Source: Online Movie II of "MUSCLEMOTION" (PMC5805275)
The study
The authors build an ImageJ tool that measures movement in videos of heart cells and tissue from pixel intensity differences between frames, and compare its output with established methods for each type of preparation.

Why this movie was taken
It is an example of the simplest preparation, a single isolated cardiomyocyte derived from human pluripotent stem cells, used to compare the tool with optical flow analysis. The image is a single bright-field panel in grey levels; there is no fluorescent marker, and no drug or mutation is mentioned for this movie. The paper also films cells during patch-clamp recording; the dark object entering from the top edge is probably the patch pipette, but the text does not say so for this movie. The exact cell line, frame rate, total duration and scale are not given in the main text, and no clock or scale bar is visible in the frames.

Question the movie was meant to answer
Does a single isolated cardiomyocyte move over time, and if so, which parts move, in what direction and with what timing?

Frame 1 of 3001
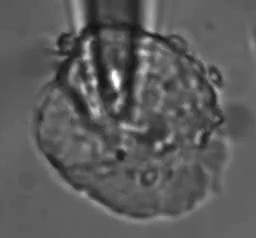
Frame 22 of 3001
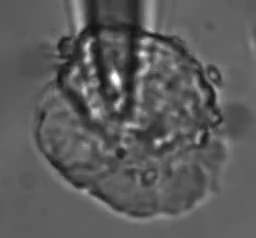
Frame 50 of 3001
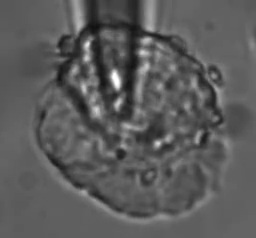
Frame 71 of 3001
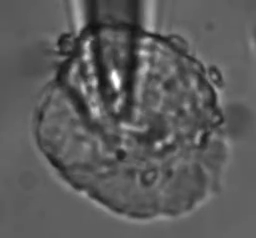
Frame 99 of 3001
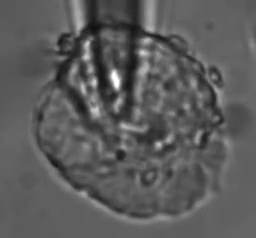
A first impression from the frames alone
Resting position of an inclusion creeps toward its contracted position over many beats, then levels off. Seen: in the kymograph the bright band between beats moves steadily toward the body and flattens at about frame 2300. The beat peaks move the same way but somewhat less, so each stroke gets smaller. The notes report 20 to 25% less travel near the tip by the end, while the cell edges still move within about 10% of their first excursion. The creep goes in the direction of shortening and does not reverse when the pipette slides back. Inference: this corner of the cell may slowly lose resting length, through rising local diastolic tension, incomplete viscoelastic recoil, or adhesion slip ratcheted by each beat. Smaller strokes from a more shortened start need no loss of contractility. Active transport of one organelle is an alternative. If the frame rate were near 100 per second, which is not given, the process would take only tens of seconds.

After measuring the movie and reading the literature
A speck's resting creep is mostly local change
In one beating human heart cell, one end of a bright speck creeps 4.7 pixels over 30 beats as the bent speck straightens, while most of the tissue around it stays put until the glass pipette shifts; a second structure on the same margin also creeps, for a reason the movie cannot show.

What is missing comes first. The movie shows one cell and one such inclusion, with no focus series, stain, calcium signal, pause in beating or pipette-free control. What drives the creep is untested. None of the 3 other movies opened holds a patched single cell.

The cell is the patched human stem-cell-derived cardiomyocyte of Figure 2A, filmed over 30 beats with a period of 99.9 frames. The kymograph line crosses the left end of a bright inclusion. There the first reader is right: its resting position creeps 4.7 px toward the thick body and levels off near frame 2000, and local stroke falls from 2.9 to 2.3 px.

The inclusion does not move as one object. A blob with an oblique arm becomes a horizontal bar. In 9 of 9 analysis settings its right end first moves the opposite way and its net shift is under 1 px. Resting tilt falls from 4.8 px to about zero, and the spot brightens. So shape, rotation or depth change supplies most of the creep; one focal plane cannot say which.

Most surrounding tissue does not follow. In beats 1 to 9, 17 of 19 patches within 16 to 40 px, and 47 of 48 farther away, creep no faster than 0.10 px per beat; planted shifts were recovered. Later the upper cell shifts about 0.95 px as the pipette moves, tracking it in both axes. That the pipette drags the cell is inferred.

Several results go against a purely local account. The two exceptional nearby patches belong to a second structure on the same margin, which creeps 3.7 to 4.1 px in the same direction and never levels off. In a looser test 22 of 95 patches move up more than 0.3 px. Ten of 17 edge directions end at least 0.25 px inward and four outward. Stroke declines 5 to 13% at most landmarks and 29% at the ring. A slow retraction of the lower-right margin, or a small loss of resting length, therefore stays possible. Still, the patch between the two creeping structures is motionless in beats 1 to 9 and the bottom edge moves outward, which does not fit a whole corner shortening.

I put 0.75 on local change of the inclusion as the main source. The source paper, in the text, figures and manual read, does not report this. The nearest paper opened, PMC3984432, reports weaker beating in patched cells, and PMC3136939 covers deformation of organelles by contraction. What is left is a small description from one cell; interest is low.

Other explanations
Slow local retraction of the lower-right margin of the thick body, moving discrete structures: for, 2 structures on this margin creep the same way; against, the patch between them is still (0.000 px/beat) and the inclusion's right end first moves down. 0.15 as main cause.

Loss of resting length or rising diastolic tension of the whole corner: for, slight inward shift in 10 of 17 edge directions and mild general stroke decline; against, 17 of 19 near patches do not creep in beats 1-9, the bottom edge (90 and 105 degrees) moves out 0.5-0.75 px, edges nearest the inclusion move 0.5 px or less, and late-diastole time courses are alike early and late. Not excluded as a small contribution. 0.05.

Directed movement of organelles or of two small objects sliding into line: not excluded; overlaps the favoured reading. About 0.15.

Adhesion slip: the sheet below barely moves (-0.18 px). 0.02.

Pipette traction alone: tip slope 0.002 px/beat while the left end creeps at full rate in beats 1-9. 0.03.

Stage drift: upper-right dust steady to 0.07 px in y. Global focus drift: sheet and left-lobe sharpness constant. Below 0.03; a local depth change is inside the favoured reading.

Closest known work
PMC3984432 (opened in passages), nearest: video displacement fields of single hiPSC cardiomyocytes, with current clamp as reference; reports the pipette blocking the view and weaker beating during patching. Same: single patched cell, label-free. Differs: passages read report no slow shift of an internal landmark.
PMC3136939 (opened in passages): mitochondria as passive bodies deformed by contraction; within-beat, not over beats.
PMC6312496, PMC7773778 (search abstracts only): mitochondrial deformation; limited mitochondrial movement in adult cells.
PMC5805275 (source, opened): same movie, feature not analysed.
Left as new: only the description of 1 inclusion straightening and 1 margin structure creeping in 1 patched cell.

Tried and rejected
Whole-object template tracking failed after about frame 1550; thresholded centroid and angle jumped when the faint arm left the mask; conclusions use ridge positions, optical flow and patches. My first statement that neighbours and edges were essentially still was too broad and is narrowed after checks. Raw correlation of relative creep with the pipette (r=0.92) drops to 0.13 after differencing. Loose patch matching on the inclusion gave conflicting values (+5.6 to -3.6 px) because its shape changes, so those are not used. Stage drift, global focus, repeated frames and pipette as sole cause rejected.

